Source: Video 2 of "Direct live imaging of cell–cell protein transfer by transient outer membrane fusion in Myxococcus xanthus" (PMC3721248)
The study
Earlier bulk mixing experiments indicated that Myxococcus cells can share outer membrane (OM) proteins, by an unknown mechanism. The authors use live fluorescence microscopy to study this in individual gliding cells.

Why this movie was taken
It is one of two live recordings of a mixture of two strains (DZ2 background), mixed 1:1 at low density and imaged on an agar pad. Donor cells express OM-sfGFP, a bright green protein carrying a type II signal sequence that sends it to the outer membrane. Recipient cells express IM-mCherry, a red protein sent to the inner membrane, which marks their identity. Three panels show the same field: phase contrast (left), green fluorescence (middle), red fluorescence (right). One picture every 30 s; 23 frames, so about 11 min. No clock or scale bar is visible in the frames supplied. The text does not say which still figure, if any, comes from this movie.

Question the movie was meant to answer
Does the green or red signal of individual cells change during filming, and if so, in which cells, when and under what circumstances?

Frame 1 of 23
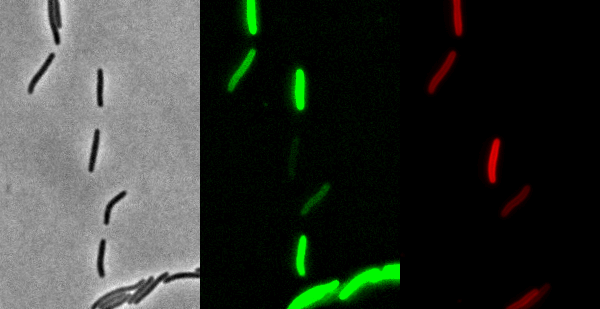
Myxococcus xanthus is a rod-shaped, Gram-negative soil bacterium that hunts and develops in groups. Its cells glide along their long axis using surface motility machinery and periodically reverse, so they repeatedly meet, align and separate. Each has an inner membrane, a periplasm with cell wall, and an outer membrane facing its neighbours. Donors send sfGFP to the outer membrane, while recipients hold mCherry in the inner membrane as an identity tag. If only outer membrane material is shared, recipients should gain sfGFP while donors stay free of mCherry. The timing of any gain could help separate contact-dependent passage from release of vesicles or diffusible protein.

The mixture is already heterogeneous. Two isolated rods have intense sfGFP and no detectable mCherry, as expected of donors. Between them, the strongest mCherry recipient has barely detectable sfGFP signal, which may be no more than the cell's own autofluorescence. The dimmer, bent recipient beside it has about three times as much, and another near the upper group about seven times as much. Bleed-through from mCherry would give the opposite ranking, so these two probably acquired sfGFP before filming, though one frame cannot prove it. Their starting levels are the reference for any later gain. The cells are evidently moving: the bent one has straightened between the phase and fluorescence exposures. The faintest recipient, not visibly touching a donor, is the most sensitive one to watch.

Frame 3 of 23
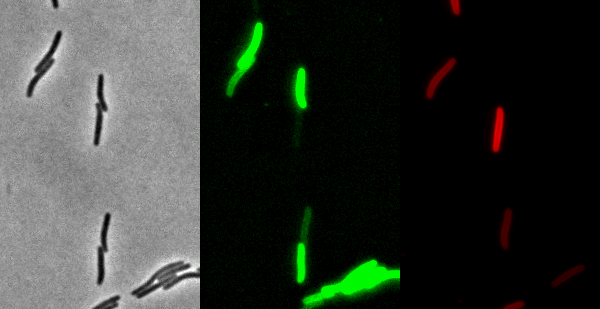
Gliding is now bringing donors and recipients into contact, setting up the first test of transfer. Over this minute, a donor leaves the upper group and slides along the nearby partly loaded recipient. The formerly bent recipient meets the lower donor end to end, then overlaps its pole. By the current frame the faintest recipient has also reached the central donor, and their poles overlap slightly.

None of these recipients has clearly gained sfGFP. The faintest stays barely detectable along its body, and any brightness next to a donor pole could be donor glare. Its contact is at most about 30 s old, so transfer may need longer or closer alignment. The recipient left behind at the top shows only weak sfGFP, although it apparently lay beside the departing donor. Mere proximity therefore does not seem to load a cell at once. Donors still show no mCherry, consistent with inner membrane protein staying put.

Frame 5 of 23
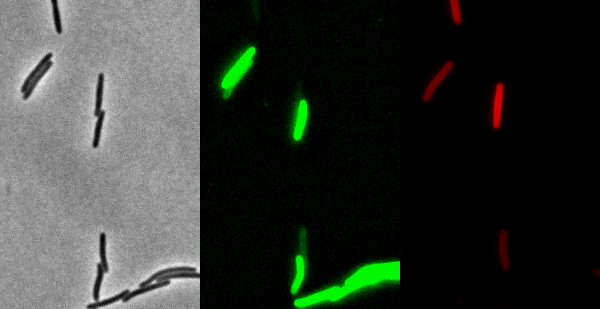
The central donor and the faintest recipient now glide past each other in opposite directions, bringing their outer membranes into contact along much of their length. Over the minute, the recipient goes from overlapping one donor pole to lying alongside the donor, then to overlapping the other pole. The small exposed part of the recipient still has barely detectable sfGFP, so this pass has not visibly loaded it. Glare hides the part beside the donor, and a small gain could be missed. If membrane material passes during contact, a sliding encounter this brief is probably too short, or the contact too unstable, to move much of it.

The upper donor slides almost fully alongside its partly loaded recipient, giving a closer and more sustained contact. The recipient's exposed pole remains much dimmer than the donor, so any gain must be judged after they separate. The lower pair stays in contact over the whole minute as it glides toward the donor-rich chain, without clear brightening of its recipient. Neither isolated donor has gained mCherry.

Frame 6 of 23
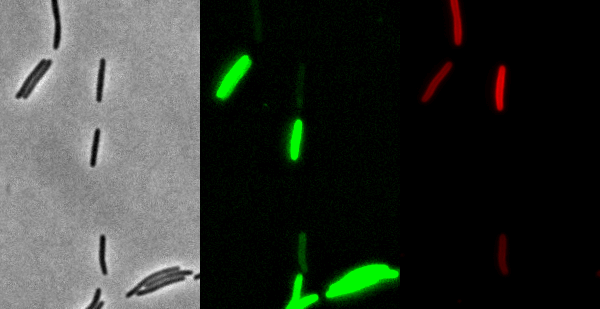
The upper donor and recipient, which have slid along each other since the last interval, are now almost fully aligned, giving the broadest donor contact of any recipient so far. Intense sfGFP spans both rods, and the recipient's dimmer pole is no longer exposed. This is not yet evidence of transfer: a recipient that was already well loaded now lies about one cell width from a saturated donor, so glare added to its own signal would look the same. The decisive test is whether it is brighter than its starting level once it separates. The donor side gains no visible mCherry, so the inner membrane tag is not following.

The central donor and recipient have glided apart, exposing the whole recipient. It carries faint, fairly even sfGFP, only about a tenth above its starting level, which is too little to call a gain. The brief sliding encounter therefore moved little protein, if any. The lower recipient also pulls away from its donor, and its moderate sfGFP has not risen despite prolonged polar contact. Contact alone is evidently not sufficient; the area or stability of alignment may matter, as may differences between individual cells.

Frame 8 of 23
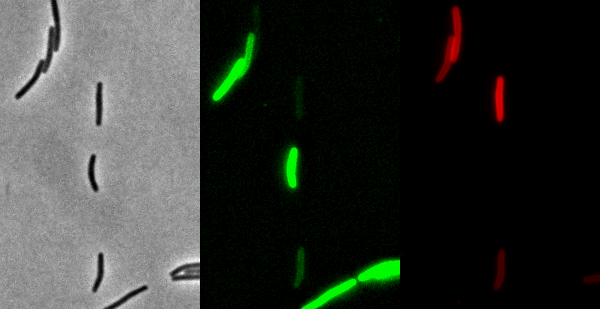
The upper recipient has slid most of the way out from beside its donor, and its exposed body carries about the same sfGFP as when it stood alone at the start. It is much brighter than the lower recipient, but it already was. A contact of about two minutes, mostly broad and side by side, has therefore not visibly loaded it further, and the intense signal during alignment was largely donor glare added to its own protein. The donor must still hold far more sfGFP than this recipient, so a lack of protein to pass cannot explain the result. Broad alignment alone seems not to guarantee transfer; the outer membranes may have to make a specific connection that this pair did not form.

The donor's free portion shows no mCherry; the brightest mCherry lies where two recipients overlap. The faintest recipient and the lower one, both now isolated, stay at their previous levels, which argues against uptake of freely diffusing sfGFP. The loaded recipient now lies against the weakly labelled top one, whose exposed part remains faint, so onward transfer can be watched.

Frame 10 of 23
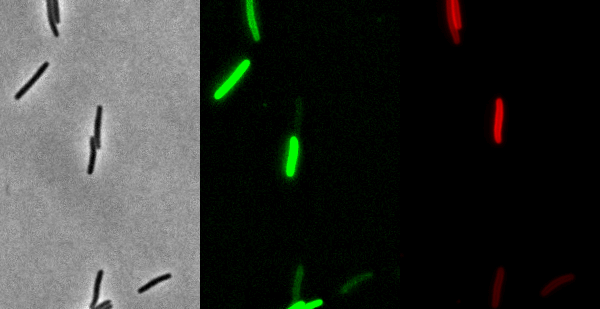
The upper recipient now stands clear of its donor and completes the separation test: its sfGFP, fairly even from end to end in the part still in view, is within about a tenth of the level it had before contact. The long alignment thus produced no clear transfer, and the cell simply kept protein it had acquired earlier. That its sfGFP neither rises nor drains away suggests that acquired protein is held stably, probably in its outer membrane. The freed donor shows no mCherry along its whole length, so the inner membrane tag did not cross back. The donor still looks saturated, so any loss from it cannot be judged.

The loaded recipient stays alongside the top recipient as both glide away, but that partner has not clearly brightened. Onward transfer remains unproven, as the cells overlap and are leaving the field.

The central donor and faintest recipient approach again, touch end to end, then overlap at their poles. At least one must have reversed. The recipient's exposed body is still barely labelled.

Another mCherry-bearing recipient emerges from the donor-rich chain with only weak sfGFP, showing again that proximity to donors does not guarantee heavy loading. The lower recipient has just met donors at the bottom edge, without clear gain.

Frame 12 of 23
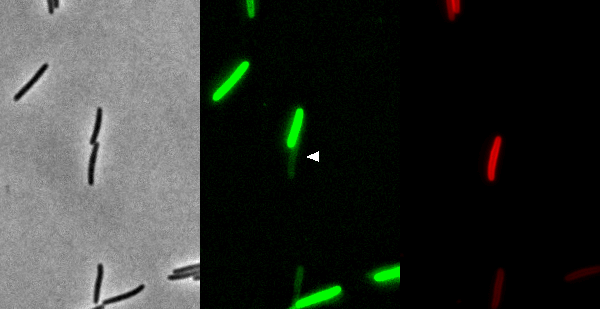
The central donor and the faintest recipient make a second full pass, and this time the recipient gains sfGFP. They glide in opposite directions, from polar overlap to lying side by side along most of their length, then to touching at the opposite poles about a minute later. The recipient's exposed far half, now next to the authors' arrowhead, is almost twice as bright as its exposed half was on the approach. Donor glare added little there at a similar distance, so it cannot account for the rise, although it still inflates the part nearest the donor. Signal already far from the donor suggests that outer membrane protein passed during this contact and spread along the cell within about a minute. The same two cells passed each other earlier with almost no change, so a matched pair does not transfer at every meeting. The donor's free part shows no mCherry. Separation should confirm the gain.

The lower recipient keeps its level although its pole still touches a donor, again suggesting that a small contact is inefficient. The recipient that left the donor-rich chain has met another donor and now lies beside it, with glare hiding any change. The already loaded recipient stays bright as it leaves the field, while the freed donor hardly moves.

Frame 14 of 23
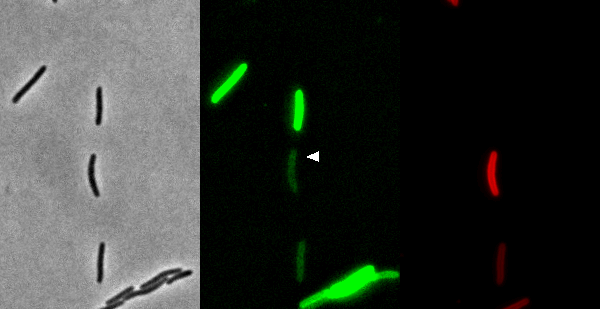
The central recipient now passes the separation test: it carries a little over twice the sfGFP it had at the start. It and the donor glide apart, from overlapping poles to end-to-end contact to a clear gap within a minute. The recipient keeps a fairly even signal along its body, now close to that of the lower recipient, which was clearly brighter at the start. Its mCherry shows no comparable rise, so bleed-through is an unlikely cause. Nearly all of the gain came with the second encounter; the first had changed it by about a tenth at most. The upper recipient, by contrast, showed no clear gain after a longer alignment, so the amount transferred varies between encounters and is not set by contact time alone. The departing donor carries no mCherry.

The lower recipient leaves the donors, apparently after reversing, with its level unchanged despite prolonged polar contact. Below it, donors join into a dense chain. An mCherry-bearing recipient entering beside them shows considerable sfGFP, but its earlier level is unknown and glare contributes.

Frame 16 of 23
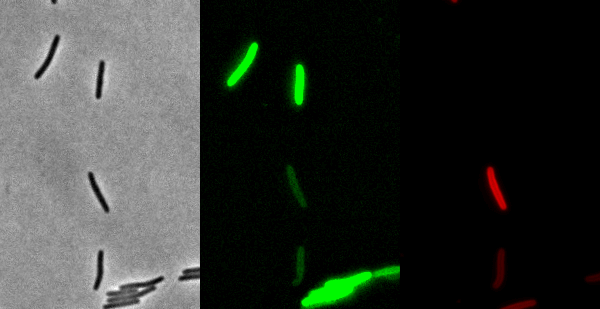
The central recipient keeps its modest sfGFP for another minute with no donor in contact, which strengthens the case that it really acquired the protein. As it and the donor glide apart and the gap widens to several cell widths and more, the recipient's signal neither fades toward its starting level nor keeps rising. Transfer therefore appears to stop when contact ends, while the protein already passed is retained and fairly evenly spread. The separated donor still shows no mCherry.

The freed upper donor, nearly still before, glides off again and bends as it speeds up, so its pause was temporary. Its body is free of mCherry after its long contact.

The lower recipient drifts back toward the donors, probably after another reversal, and its near pole curves close to their stack. Its sfGFP has not risen. The donors pack side by side while others separate from the group, and an mCherry-bearing recipient enters near those; its sfGFP cannot be judged beside them.

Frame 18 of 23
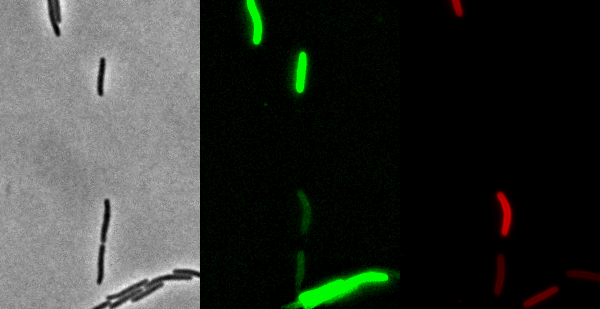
A new donor–recipient pair forms at the upper edge. The faster of the two isolated donors glides to meet an mCherry recipient coming the other way, and within a minute they go from pole-to-pole to overlapping side by side. The recipient's entering pole carried little sfGFP just before they aligned, so it is not likely to be the well-loaded cell that left earlier; it may be the weakly labelled top recipient returning. Any gain is now hidden by donor glare, and the pair is leaving the field.

The central recipient glides down until its pole meets, or nearly meets, the lower recipient's. Their sfGFP levels are similar, so exchange between them would barely show. Their mCherry differs strongly, yet the dimmer cell has not brightened; this contact is too new and small to be a strong test of inner membrane transfer. Both keep their modest sfGFP, the lower one even with its other pole against the donors.

The donor stack slides out into a longer chain, and a recipient trailing at its end remains weakly labelled, so travelling among donors has not loaded it heavily.

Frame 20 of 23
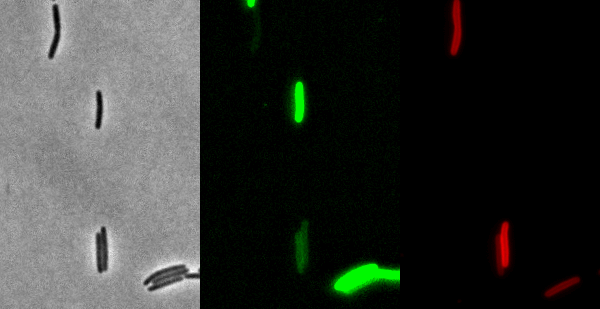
The upper-edge encounter ends without heavy transfer. The recipient slides past its donor, and its freshly exposed body carries only faint sfGFP, less than half that of the two lower recipients, so the brightness during overlap was mostly donor glare. It is as faint as the top recipient that left earlier, and has the same mCherry level, so it is probably that cell coming back unchanged. Although cells partly left the field, the overlap lasted roughly a minute, comparable to the second pass that loaded the central recipient. Contact time alone therefore does not seem to set transfer. Probably some encounters establish a productive outer membrane connection while in others the cells merely slide past, though a very small gain could be missed.

The two lower recipients glide into each other, going from pole-to-pole to almost full side-by-side alignment. Their mCherry levels remain sharply different, with the dim cell showing no clear gain, so inner membrane protein is not visibly equalizing; the broad contact is still under a minute old. Their similar sfGFP hides any exchange. The donor stack glides away and frees the lower recipient, still modestly labelled; an mCherry recipient within the stack is masked by donor glare.

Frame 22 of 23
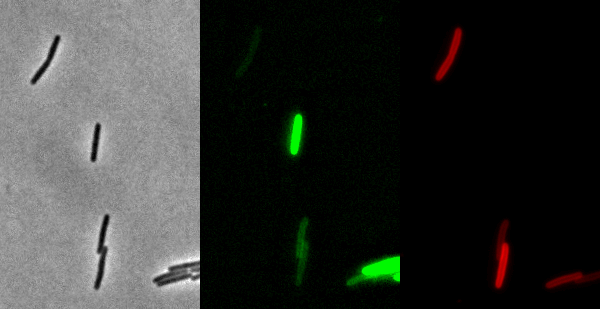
The two lower recipients slide past each other and separate to a small polar overlap, and their inner membrane tags have not mixed. The strongly mCherry-labelled cell, which came from above, now lies below, while its partner remains dim after more than half a minute of close alignment. This supports the inner membranes staying separate, although this pair may not have made a productive connection. Their exposed ends carry modest sfGFP, slightly stronger in the mCherry-dim cell. The brighter middle is probably two cells' signals adding together, not new transfer.

The upper recipient is now clear of donors along its whole length and remains faint, completing the separation test and confirming that heavy transfer did not occur there.

As the donor stack glides outward, it exposes part of an mCherry recipient with intermediate sfGFP, far below donor level. When it acquired this is unknown, and nearby glare contributes. The central donor glides toward the recipient pair, still without mCherry.

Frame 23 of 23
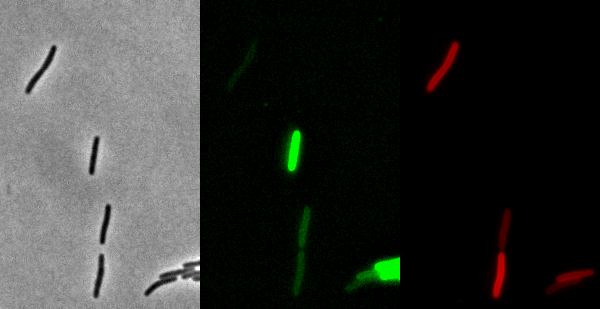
The two lower recipients finish their encounter and stand pole to pole with a narrow gap, each keeping its own inner membrane tag. The strongly mCherry-labelled cell has not visibly passed mCherry to its dim partner. The brighter middle of the pair has disappeared as the cells separated, confirming that it was summed signal from the overlap. Both retain modest, even sfGFP; the strongly labelled cell began almost without any, so its gain has lasted several minutes after its last donor contact.

At the donor stack, two recipients with different mCherry levels appear to slide past each other as the donors draw back. Both carry sfGFP far below donor level. The top recipient stays faint, and the approaching central donor still lacks mCherry.

Overall, the movie supports contact-dependent, variable transfer of outer membrane protein, with no visible inner membrane transfer. A transient outer membrane connection is the likely route, but these frames cannot show its structure.

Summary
*Myxococcus* cells glide along their long axis and reverse, so donors and recipients repeatedly meet and part. At 0 min, donors carry intense OM-sfGFP; mCherry recipients already vary from barely labelled to well loaded. Between about 1 and 3.5 min, the most loaded recipient lies along a donor; when it separates (4–4.5 min) its level is within about a tenth of its start, so no clear transfer occurred. The faintest recipient slides past the central donor at about 1–2 min with little or no gain. They meet again at about 4–6 min and are clear of each other by 6.5 min. The recipient now carries a little over twice its starting sfGFP, evenly spread, and keeps this to 11 min. Other contacts, including an overlap near 8–9.5 min, leave recipients without clear gain. From 9 to 11 min two recipients pass without visibly mixing mCherry. Outer membrane protein probably passes during some contacts and spreads laterally, while the inner membrane tag stays put.

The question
Partly answered. One recipient clearly changed: the cell that began almost without sfGFP roughly doubled its signal during its second donor encounter, most of it between frames 10 and 12; compare frames 1 and 6 with 12, 14, 18 and 23. Its isolation at frames 14–16 excludes donor glare, and its unchanged mCherry argues against bleed-through. The upper recipient only looks as if it brightens (frames 4–8) while beside its donor; frames 1 and 10 match. No isolated donor gained mCherry, and no recipient clearly changed in mCherry, as in bulk experiments where inner membrane reporters did not transfer [PMC3325183]. Saturated donors hide any sfGFP loss. One transfer event, glare during contact and 30 s sampling leave the exact moment, efficiency and mechanism unresolved.

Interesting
1. The same two cells gave different outcomes: a first pass with almost no gain, then a second of similar length that doubled the recipient's sfGFP. Longer alignment of the upper pair gave none. Known transfer needs the surface protein TraA and its partner TraB in both cells [PMC3325183], but a mismatch cannot explain one pair doing both. Perhaps a productive connection forms only by chance during contact. Fairly sure of the variability; the cause is a guess. Test: score many pairs for contact area and duration, and image TraA during passes.

2. Acquired sfGFP reaches the recipient's far half by 5.5 min and is even by 6.5 min, without a patch at the contact site. This suggests a fluid outer membrane. In other work a similar outer membrane reporter diffused at about 0.19 µm²/s [PMC12045341], enough to even out along a cell in tens of seconds. Fairly sure of the pattern, less so of the mechanism, since glare hides the first moments. Test: photobleach part of a recipient, and image faster with a dimmer donor.

3. Cells reuse paths. The central cells stay in one column, and the last upper recipient lies where another lay at 0 min. They may follow slime trails, which gliding cells leave and others may follow [PMC4880591], making repeated encounters more likely. Moderately sure. Test: stain slime and compare tracks with chance.

